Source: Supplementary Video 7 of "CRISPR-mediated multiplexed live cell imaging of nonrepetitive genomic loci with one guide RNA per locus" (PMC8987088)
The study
The authors develop Casilio, a CRISPR labelling method in which dCas9 and one guide RNA per locus recruit many copies of a fluorescent protein to an unmodified, nonrepetitive DNA sequence, and use it to film chromatin in live human cells.

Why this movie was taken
It is one of two example movies of three-colour labelling along a single chromatin loop. The cells are live HCT116/RAD21-mAID cells expressing dCas9; no auxin treatment (which would deplete RAD21) is mentioned for this movie. Panels from left to right: Clover (green) marks the IER5L promoter; iRFP670 (red) marks a mid-point of the loop; mRuby2 (magenta) marks the IER5L super-enhancer; the last panel is the merge. Frames are maximum-intensity projections of confocal z-series, deconvolved, with levels set to show nuclear spots rather than background. 41 frames, printed clock 0 to 10 min, so about 15 s apart. Scale bar 5 µm.

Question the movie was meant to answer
Where are the three labelled points relative to one another in the nucleus, and does their arrangement change over time or differ between alleles?

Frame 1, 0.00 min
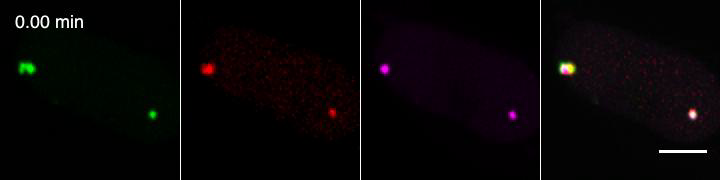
This human nucleus carries two copies of the IER5L locus, each marked at three points along one chromatin loop: promoter (Clover), mid-point (iRFP670) and super-enhancer (mRuby2). At each site dCas9 and a single guide RNA gather many fluorescent proteins, so a spot reports where that DNA is, not whether it is transcribed; the faint nuclear haze is probably unbound label. In other work, cohesin, which contains RAD21, extrudes DNA into loops, often until CTCF stops it, and so brings distant elements together. No auxin treatment is mentioned, so RAD21 is presumably present. The movie asks whether the three points stay together and whether the two alleles behave alike.

The alleles start out differently, about 14 µm apart near opposite ends of the elongated nucleus. At one, all three labels overlap in a compact spot, consistent with a folded loop, though projection hides separation in depth. At the other, the promoter signal is a doublet roughly 0.7 µm across and the mid-point is similarly broadened, while the super-enhancer is one spot lying with only one half. The doublet may be replicated sister chromatids, with the second super-enhancer unlabelled, unreplicated or unresolved. A single frame cannot distinguish these or show active looping.

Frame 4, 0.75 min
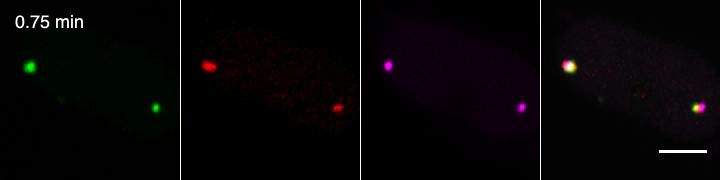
The compact allele has opened out. Its promoter and super-enhancer, overlapping at the start, are now about 0.7 µm apart, with the mid-point between them as in their order along the DNA. The opening is not steady: the three points first spread into a triangle, partly regroup at 0.50 min, then the super-enhancer shifts most in the last 15 s. Both alleles drift slightly the same way, so some motion belongs to the whole nucleus, but this separation is local, since labels at the other allele still overlap. Such back-and-forth probably reflects thermally driven chromatin motion in a loosely held or open loop; it does not show cohesin letting go.

At the other allele, the promoter doublet tilts and merges into one spot, while the mid-point stays elongated. The two promoter copies either came together or now lie one above the other in the projection. That fits two mobile, tethered copies, such as sister chromatids, but does not prove it.

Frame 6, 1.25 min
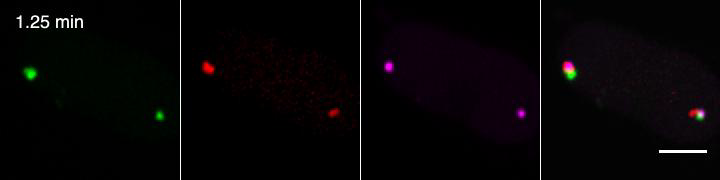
The allele that opened out keeps rearranging faster than a stable loop or steady extrusion would predict. By 1.00 min its super-enhancer has crossed to the opposite side of the mid-point, about 1.2 µm in 15 s, then swings back to within roughly 0.3 µm of the promoter while the mid-point is left about 0.7-0.8 µm out. That last arrangement is what a loop with joined ends would look like, but one projected frame cannot show contact. The excursion is large for chromatin diffusion, so locus motion between channel exposures may exaggerate it; the other super-enhancer barely moves, which argues against a shift of the whole channel.

The other allele now separates differently: its promoter signal moves about 0.7 µm away while the mid-point and super-enhancer stay together. The promoter signal looks slightly two-lobed again, so its earlier merging was probably not lasting. The alleles therefore change independently, probably through tethered, fluctuating chromatin motion.

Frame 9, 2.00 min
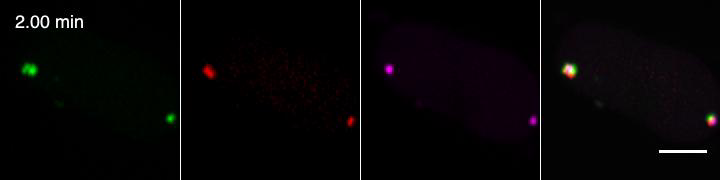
The allele that first opened is carried bodily toward its end of the nucleus. Between 1.25 and 1.50 min its promoter and mid-point move about 1.5 µm and its super-enhancer somewhat less, while the other allele barely shifts, and the outward position is then largely kept. Because all three points go the same way, their shared chromatin neighbourhood was probably displaced. The nuclear outline keeps its orientation, so the whole nucleus does not turn in the plane; a local stretch of that end, which is cut off by the field, cannot be excluded. The super-enhancer's lag may partly reflect imaging during the move. The loop's own geometry changes separately: a triangle about 0.5 µm across at 1.50 and 1.75 min folds into overlapping labels by 2.00 min, so the earlier opening was reversible.

At the other allele the promoter resolves again into a doublet about 0.7 µm apart, which pivots between frames and now overlaps the mid-point and super-enhancer. Its return favours two linked copies, such as sister chromatids, although the super-enhancer remains single. Both alleles are now compact in projection, which does not establish contact.

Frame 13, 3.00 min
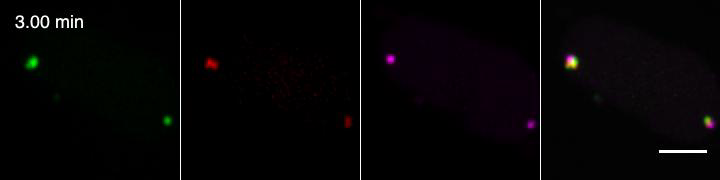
The allele that regrouped at 2.00 min opens again, and its three points keep changing partners instead of settling into one fold. At 2.25 min the super-enhancer sits about 0.9 µm from the overlapping promoter and mid-point. By 2.50 min it lies between them, and by 2.75 min it overlaps the mid-point while the promoter stands about 1.2 µm away. At 3.00 min all three are again within about 0.5 µm. No order is built up step by step, so flexible, fluctuating chromatin fits better than steady extrusion. However, individual labels jump up to about 1.5 µm in 15 s. If the locus moves this fast between channel exposures, some of the separation may be a timing effect.

The allele with the promoter doublet stays compact, drifting together by under 1 µm as its two promoter lobes swing to the opposite tilt. This supports linked copies, probably sister chromatids, and shows that the alleles differ in mobility as well as arrangement.

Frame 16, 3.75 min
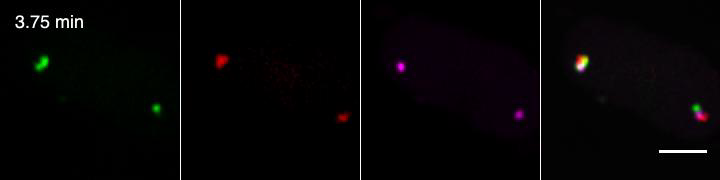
Both alleles now move inward, so the displacement of the first-opened allele toward its nuclear end was not lasting. From 3.00 to 3.75 min their promoters approach from about 15 to 13 µm apart. The nuclear outline keeps its orientation and shortens by only about 0.3 µm, so chromatin probably moves within the nucleus rather than being carried by a turn or contraction of it.

Each loop also rearranges. At the first-opened allele, the promoter lies between the other two points at 3.25 min, when the super-enhancer signal briefly looks two-lobed, perhaps because it moved during its exposure. The mid-point lies between the ends at 3.50 min, and the super-enhancer is in the middle at 3.75 min. The promoter has just moved nearly 2 µm while the mid-point lags, ending about 1.2 µm away, a gap that sequential channel exposure could enlarge.

The doublet allele, previously compact, spreads into a triangle at 3.50 min. Its super-enhancer then swings about 1.5 µm to overlap one promoter copy. The copies pivot but stay linked, still fitting sister chromatids. The alleles' difference in mobility now looks temporary, and neither holds a stable fold.

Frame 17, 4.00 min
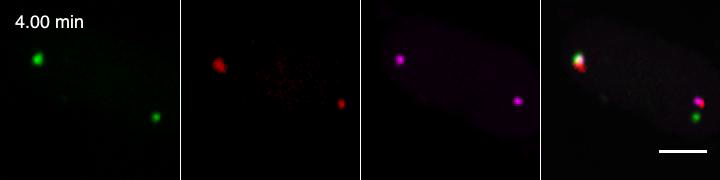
The first-opened allele is now at its most open in recent frames, because its promoter breaks away from a pair formed by the mid-point and super-enhancer. Those two shift about 1.4 µm the same way and stay within about 0.5 µm of each other, while the promoter moves nearly 1 µm the opposite way, leaving it about 1.7 µm from the super-enhancer. The super-enhancer thus stops being the middle point, which argues against the loop ends being held together now. The flip is fast, and the allele's own motion between channel exposures could exaggerate it. A uniform channel shift cannot explain it, since the promoter and mid-point signals each move in opposite directions at the two alleles, and a turn of the whole nucleus is unlikely because its outline keeps its orientation.

At the other allele, the promoter doublet merges into one compact spot beside the super-enhancer, while the elongated mid-point sits about 0.7 µm away. The sister copies, if that is what they are, have probably realigned in projection. The promoters are no longer approaching, now nearly 14 µm apart.

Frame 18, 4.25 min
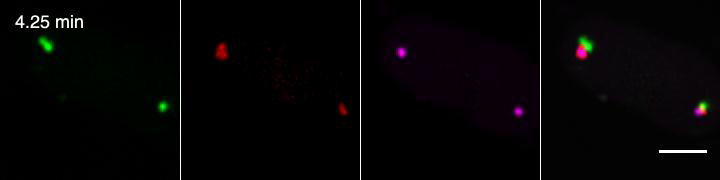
The first-opened allele closes most of its gap: its promoter moves about 1.3 µm one way while the super-enhancer moves about 1.1 µm the other, leaving them about 0.7 µm apart with the mid-point overlapping both. At the other allele the promoter is again a doublet, which favours linked copies, probably sister chromatids. Its super-enhancer now sits on the elongated mid-point, roughly 1 µm from the nearer promoter copy.

The mid-point and super-enhancer signals move in opposite directions at the two alleles, and the lines joining the alleles swing 8-9° for these labels but only about 2° for the promoters, so all three now nearly agree. The nuclear outline keeps its orientation, so the nucleus as a whole has not turned in the plane; chromatin moving inside it, or a roll about its long axis, could do this. A shared turn is also a poor explanation for the opening at 4.00 min, because the other allele's promoter and super-enhancer were then only 0.2 µm apart. Motion of the opened allele alone between label exposures remains possible. The promoters shift together and stay nearly 14 µm apart.

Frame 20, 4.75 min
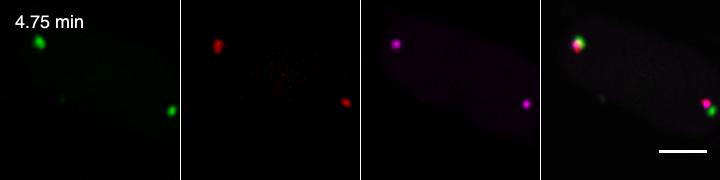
The two alleles now move apart, and all three labels agree on this. Promoter separation grows from about 14 to 15.5 µm, with smaller increases for the other points. A turn within the image plane cannot change these distances, and the visible nuclear outline lengthens by only about 0.2 µm, so chromatin near the ends probably shifts outward within the nucleus; the end cut off by the field could hide some stretch.

At the first-opened allele, the mid-point moves first, about 1 µm by 4.50 min, leaving the super-enhancer between it and the promoter. The super-enhancer then joins the mid-point while the promoter remains about 1 µm away. The promoter and super-enhancer are thus about 0.5 and then 0.9 µm apart in two successive frames, more consistent with an open fold than the single opening at 4.00 min, although the allele's motion between exposures may still contribute.

The other allele compacts as its promoter doublet pivots, then merges into one slightly elongated spot overlapping the super-enhancer and mid-point. That again fits linked sister copies overlapping in projection, and the alleles' folds differ.

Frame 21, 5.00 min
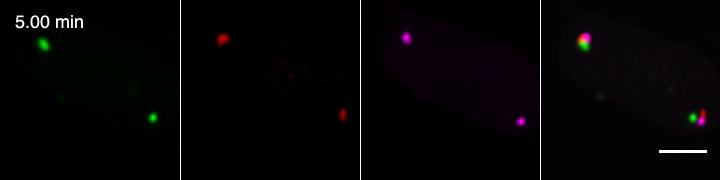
The chromatin at both ends of the nucleus swings round together: for all three labels, the line joining the alleles rotates the same way by roughly 7-11°. The nuclear outline does not follow, keeping its orientation to about 1°, so this is movement of chromatin inside the nucleus, or a roll about its long axis, not a turn of the whole nucleus in the plane. Most of the displacement of the mid-point and super-enhancer fits such a swing, since they move in opposite directions at the two alleles yet keep nearly the same separation, about 14.5 µm.

The promoter at the first-opened allele does more. It moves about 2 µm, partly inward, and crosses to the other side of its partners, so promoter separation falls from about 15.5 to 13.5 µm. The super-enhancer also slides to one end of the now elongated mid-point, leaving a triangle with the loop ends still about 0.9 µm apart. This probably combines local chromatin motion with exposure timing. The shared outward shift at 4.75 min was therefore not followed by a shared recoil.

The other allele stays fairly compact, its promoter still one elongated spot beside the overlapping mid-point and super-enhancer.

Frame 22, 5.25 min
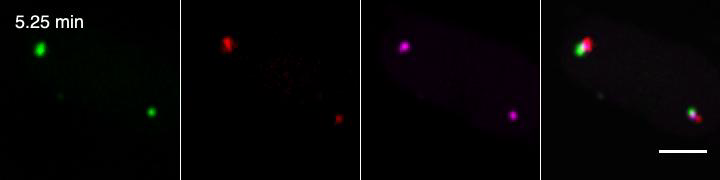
At both alleles the super-enhancer draws closer to the promoter, to roughly 0.5 µm, and partly overlaps it, with the mid-point outermost, about 1 µm from the promoter. A fold with its ends near each other and its middle out would look like this, but projected overlap is not contact, and earlier folds of this kind did not last. The match may be chance, since the two folds point in different directions.

The alleles also move closer by unequal amounts: about 1.3 µm for the super-enhancers, 1 µm for the mid-points and under 0.5 µm for the promoters. The line between promoters, like that between super-enhancers, tilts 4-5°, whereas the mid-point line barely does, and the nuclear outline keeps its orientation. Chromatin moving within the nucleus while the labels are imaged in turn probably explains this better than one rigid turn.

The doublet allele now shifts 0.7-1 µm, so it too is mobile. At the first-opened allele the mid-point becomes compact again; its earlier elongation was probably transient stretching, motion blur or two copies.

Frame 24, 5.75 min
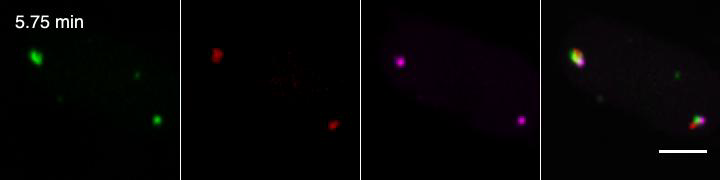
The first-opened allele folds compactly, then opens again. At 5.50 min its three points lie within about 0.5 µm; by 5.75 min the promoter sits between the super-enhancer and mid-point, which are about 1 µm apart. The ends-near, middle-out fold seen at both alleles thus did not last.

At the doublet allele, the mid-point first lies between promoter and super-enhancer. The super-enhancer then crosses to the other side, nearly 2 µm in 15 s, while its partners move about 0.8 µm or less. The line between super-enhancers turns about 10°, that between promoters about 5° and that between mid-points barely 2°, while the nuclear outline does not turn. The jump is therefore mostly local to this allele, and its motion between exposures may exaggerate it. The promoter signal stays elongated but reverses its tilt, still fitting pivoting sister copies.

A faint extra Clover spot appears inside the nucleus at 5.50 min and moves about 1.2 µm by 5.75 min, roughly with the first-opened allele's promoter. It has no mid-point or super-enhancer partner, so it is probably off-target or clustered label, not a third allele.

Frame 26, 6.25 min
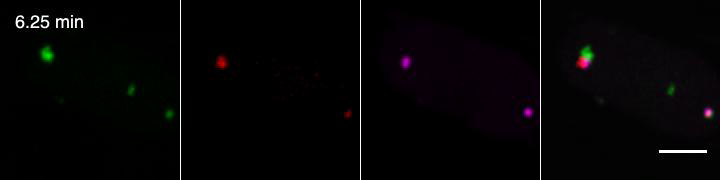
The two alleles trade arrangements: the first-opened allele folds as the doublet allele separates. By 6.00 min the first-opened allele is carried 1.3-1.6 µm toward its nuclear end with all three points together. Its promoter and mid-point then overlap, and by 6.25 min all three lie within about 0.2 µm in projection, consistent with a compact fold but not proof of contact. Its promoter and mid-point signals dim to about half while the super-enhancer's does not, so bleaching or a depth change alone is unlikely.

At the doublet allele, the promoter resolves into two lobes about 0.8 µm apart beside the overlapping mid-point and super-enhancer. It then crosses their line, moving 1.5 µm while they move about 0.5 µm, and its lobes merge again, still fitting linked sister copies. Motion of the allele between label exposures could contribute, but local motion is probable.

The extra Clover spot moves 1.8 µm while the nearby promoter barely moves, so the earlier impression that they travel together no longer holds; a mobile cluster of label is more likely.

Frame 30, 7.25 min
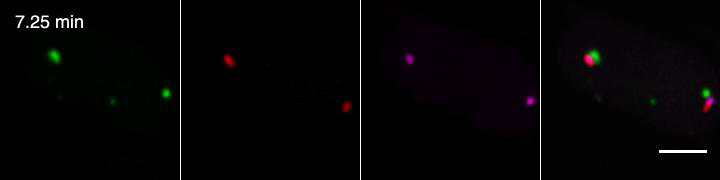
At the first-opened allele the promoter and mid-point labels nearly fade out and then return. At 6.50 min Clover is down to about 40% and iRFP670 to about a fifth of their 5.75 min levels while the super-enhancer signal stays strong; both climb back from 6.75 min. The recovery rules out bleaching as the cause; temporary label exchange or depth changes remain possible.

The two alleles again trade arrangements within 15-30 s. At 6.75 min the doublet allele opens, with promoter and mid-point about 1.8 µm apart on either side of the super-enhancer, then regroups by 7.00 min. Its promoter and mid-point moved 1-1.6 µm in opposite directions in that step, so motion between label exposures probably inflates the opening. By 7.00 min the lines joining the alleles have swung the same way for all labels, but the nuclear outline has not, so chromatin moved within the nucleus or the nucleus rolled about its long axis.

The first-opened allele stays fairly compact until 7.00 min, then its promoter moves about 1.4 µm away from the elongated mid-point, with the super-enhancer between. The other promoter moves only 0.7 µm, so local chromatin motion probably contributes. Promoter separation falls to about 12 µm. The extra Clover spot disappears at 6.75 min and one reappears over 2 µm away, fitting a mobile cluster if it is the same.

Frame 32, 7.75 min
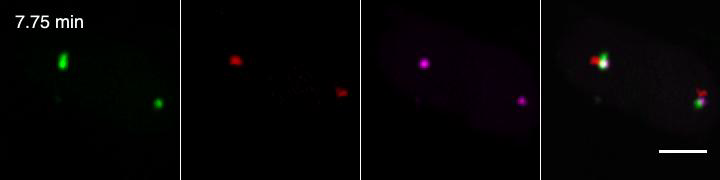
The two alleles move closer, to about 11 µm apart for all three labels, down from 12-13 µm. Most of this happens after 7.50 min, and the agreement between labels suggests that the chromatin near the nuclear ends shifts inward. The nuclear outline neither shortens nor turns, so contraction or tilt of the whole nucleus is unlikely. The lines joining the alleles rotate one way, then partly or wholly back, so the chromatin keeps swinging inside a steady outline.

The first-opened allele folds from a near-line through a triangle at 7.50 min until its promoter and super-enhancer lie about 0.4 µm apart, with the mid-point about 1 µm away. At the doublet allele, the super-enhancer now overlaps one promoter lobe, with the mid-point outermost. Both again resemble loops with their ends near each other, but timing differences between channels could contribute, and projected overlap is not contact.

The promoter doublet reopens and pivots. At 7.50 min the elongated mid-point lies close to the same axis, suggesting that both sites are duplicated, as on sister chromatids. The extra Clover spot is gone, fitting transient clustered label.

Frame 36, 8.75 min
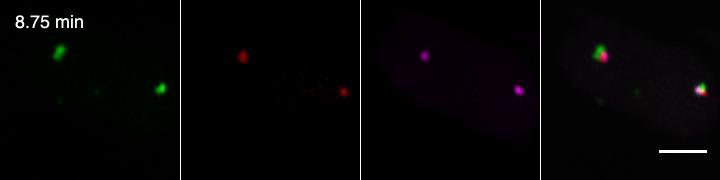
Both alleles now stay mostly compact while the chromatin at the two nuclear ends swings round. The lines joining the alleles agree for all three labels: they rotate about 12° one way between 8.00 and 8.50 min, then about 5-7° back. The nuclear outline stays at one orientation throughout, so the movement is inside the nucleus or a roll about its long axis. Allele separation stays near 11 µm, so the earlier approach has paused.

The ends-near, middle-out folds vanish within 15 s. By 8.00 min each mid-point overlaps its super-enhancer, with the promoter 0.6-0.8 µm away. The mid-point line was out of step with the others at 7.75 min and now agrees with them, so those folds were probably partly movement between exposures and are weak evidence for looping. From 8.25 min the three points lie within about 0.8 µm at both alleles. At 8.75 min promoter and mid-point are offset almost identically at both, suggesting shared movement between exposures in that frame.

The promoter doublet reopens and pivots, still fitting sister copies. A faint, unpartnered Clover spot also appears inside the nucleus, probably transient clustered label.

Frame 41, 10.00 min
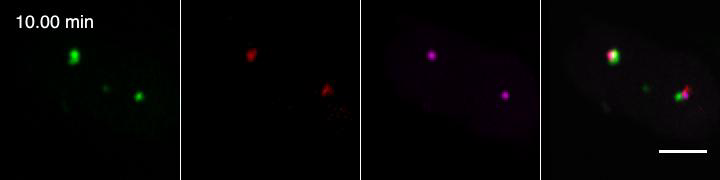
The alleles draw closer again. Separation falls from about 11 µm to 8-9 µm for all three labels, the smallest in the movie, as both alleles move inward, the first-opened one more. The lines joining them also swing 5-12° the same way by 10.00 min. The nuclear outline keeps its orientation and its visible end draws in by only about 1 µm, so shortening accounts for only part of the approach, and converging chromatin within the nucleus probably supplies the rest.

The first-opened allele spreads into a triangle at 9.50 min, its promoter about 1.4 µm from both partners. The promoter then crosses to their other side and ends about 0.7 µm from the super-enhancer. The allele's motion between exposures may inflate that opening, since the other allele's labels stay within about 0.5 µm in the same frame.

The doublet allele stays within about 0.8 µm while its promoter lobes pivot, part to about 0.8 µm at 9.75 min and draw closer again without clearly merging, still fitting sister copies. The unpartnered Clover spot shifts nearly 4 µm in 15 s, if it is one object, supporting mobile label.

Over ten minutes, neither allele holds a fold in these projections: both remain clustered but fluctuating and largely independent, without demonstrating extrusion or contact.

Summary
Each of the two IER5L alleles carries dCas9–guide complexes at three points along one chromatin loop, so the spots report DNA position, not transcription. In other work, cohesin extrudes such loops. Here RAD21 is presumably present, but neither its activity nor transcription is visible.

At both alleles the three points stay clustered, usually within about 1 µm, while their apparent arrangement keeps changing. The first-opened allele is compact at 0.00 min, open by 0.75, regrouped at 2.00, open again at 4.00-4.75, and tightly overlapping at 6.25. The other carries a promoter doublet that repeatedly merges, reopens and pivots, and its points separate at 3.50 and 6.75 min. Most arrangements reverse within 15-30 s. In other HCT116 domains, extrusion closes the path between anchors at about 0.07-0.16 kb/s [PMC12695666], only a few kilobases per frame, so micrometre jumps are not steady extrusion.

Much of the apparent reshaping is probably each allele travelling between label exposures. The promoter lies ahead of the mid-point along each allele's direction of travel, and at both alleles the smoothest single path runs mid-point, super-enhancer, promoter within each frame. Allowing for that order, which is inferred, shrinks the typical promoter to mid-point gap by about 40%. The 4.00 min opening remains above 1 µm, whereas the 7.25 min one largely disappears. In the companion three-colour cell, alleles moving only 0.1-0.3 µm per frame keep nearly constant gaps for minutes.

Larger motions are superimposed. The promoters are about 14 µm apart at the start, 15.5 at 4.75 min and 8 at the end. The line joining the alleles swings through more than 20° while the nuclear outline stays within about 4°, so chromatin moves inside the nucleus or the nucleus rolls about its long axis. The doublet allele moves about 0.25 µm per 15 s for the first three minutes and two to three times farther afterwards.

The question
The movie answers this partly. It clearly shows that the three points occupy one neighbourhood per allele, that their projected arrangement changes, and that the alleles often differ at the same moment. At 0.00 min one is compact while the other has a promoter doublet. At 4.75 min the first-opened allele's promoter stands about 1 µm from its partners while the other allele is compact, and at 6.25 min this contrast is reversed. No order or fold persists in these frames.

True simultaneous distances, and whether the promoter touches the super-enhancer, remain unresolved because of projection and the alleles' motion between exposures. In other HCT116 domains, anchors come close about once an hour for 6-19 min [PMC12695666], so ten minutes of one cell could miss such an episode. Without RAD21 depletion, this cell cannot tie the changes to cohesin.

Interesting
1. One allele's promoter forms a doublet that reopens after each merger, and its mid-point is often elongated or two-lobed, while its super-enhancer stays single. Replicated sister chromatids are likely (moderate confidence), with the second super-enhancer unreplicated, unlabelled or unresolved. Imaging cells staged for S phase with a replication marker, and labelling flanking sites, would test this.

2. The alleles' projected separation falls by roughly 40% in all three labels, while the visible nuclear outline shortens by under 10%. Net of the start, the doublet allele moves inward about 5 µm, although the nuclear end beside it draws in only about 1 µm. Chromatin probably moves within the nucleus (high confidence in the approach, low in its cause). A nuclear-envelope marker and unprojected stacks would show whether the contents turn inside the envelope, and simultaneous channel capture would remove timing errors.

3. An unpartnered Clover spot appears inside the nucleus from 5.50 min, disappears, returns and shifts up to nearly 4 µm in 15 s if it is one object. It is probably clustered or off-target label (moderate confidence). A non-targeting guide, or swapping fluorophores between loci, would show whether it depends on the promoter guide or on Clover.

4. At 6.50 min the first-opened allele's promoter and mid-point labels nearly fade out, then recover while its super-enhancer stays bright. Label exchange or a depth change is possible (low confidence in either); unprojected stacks would separate them.

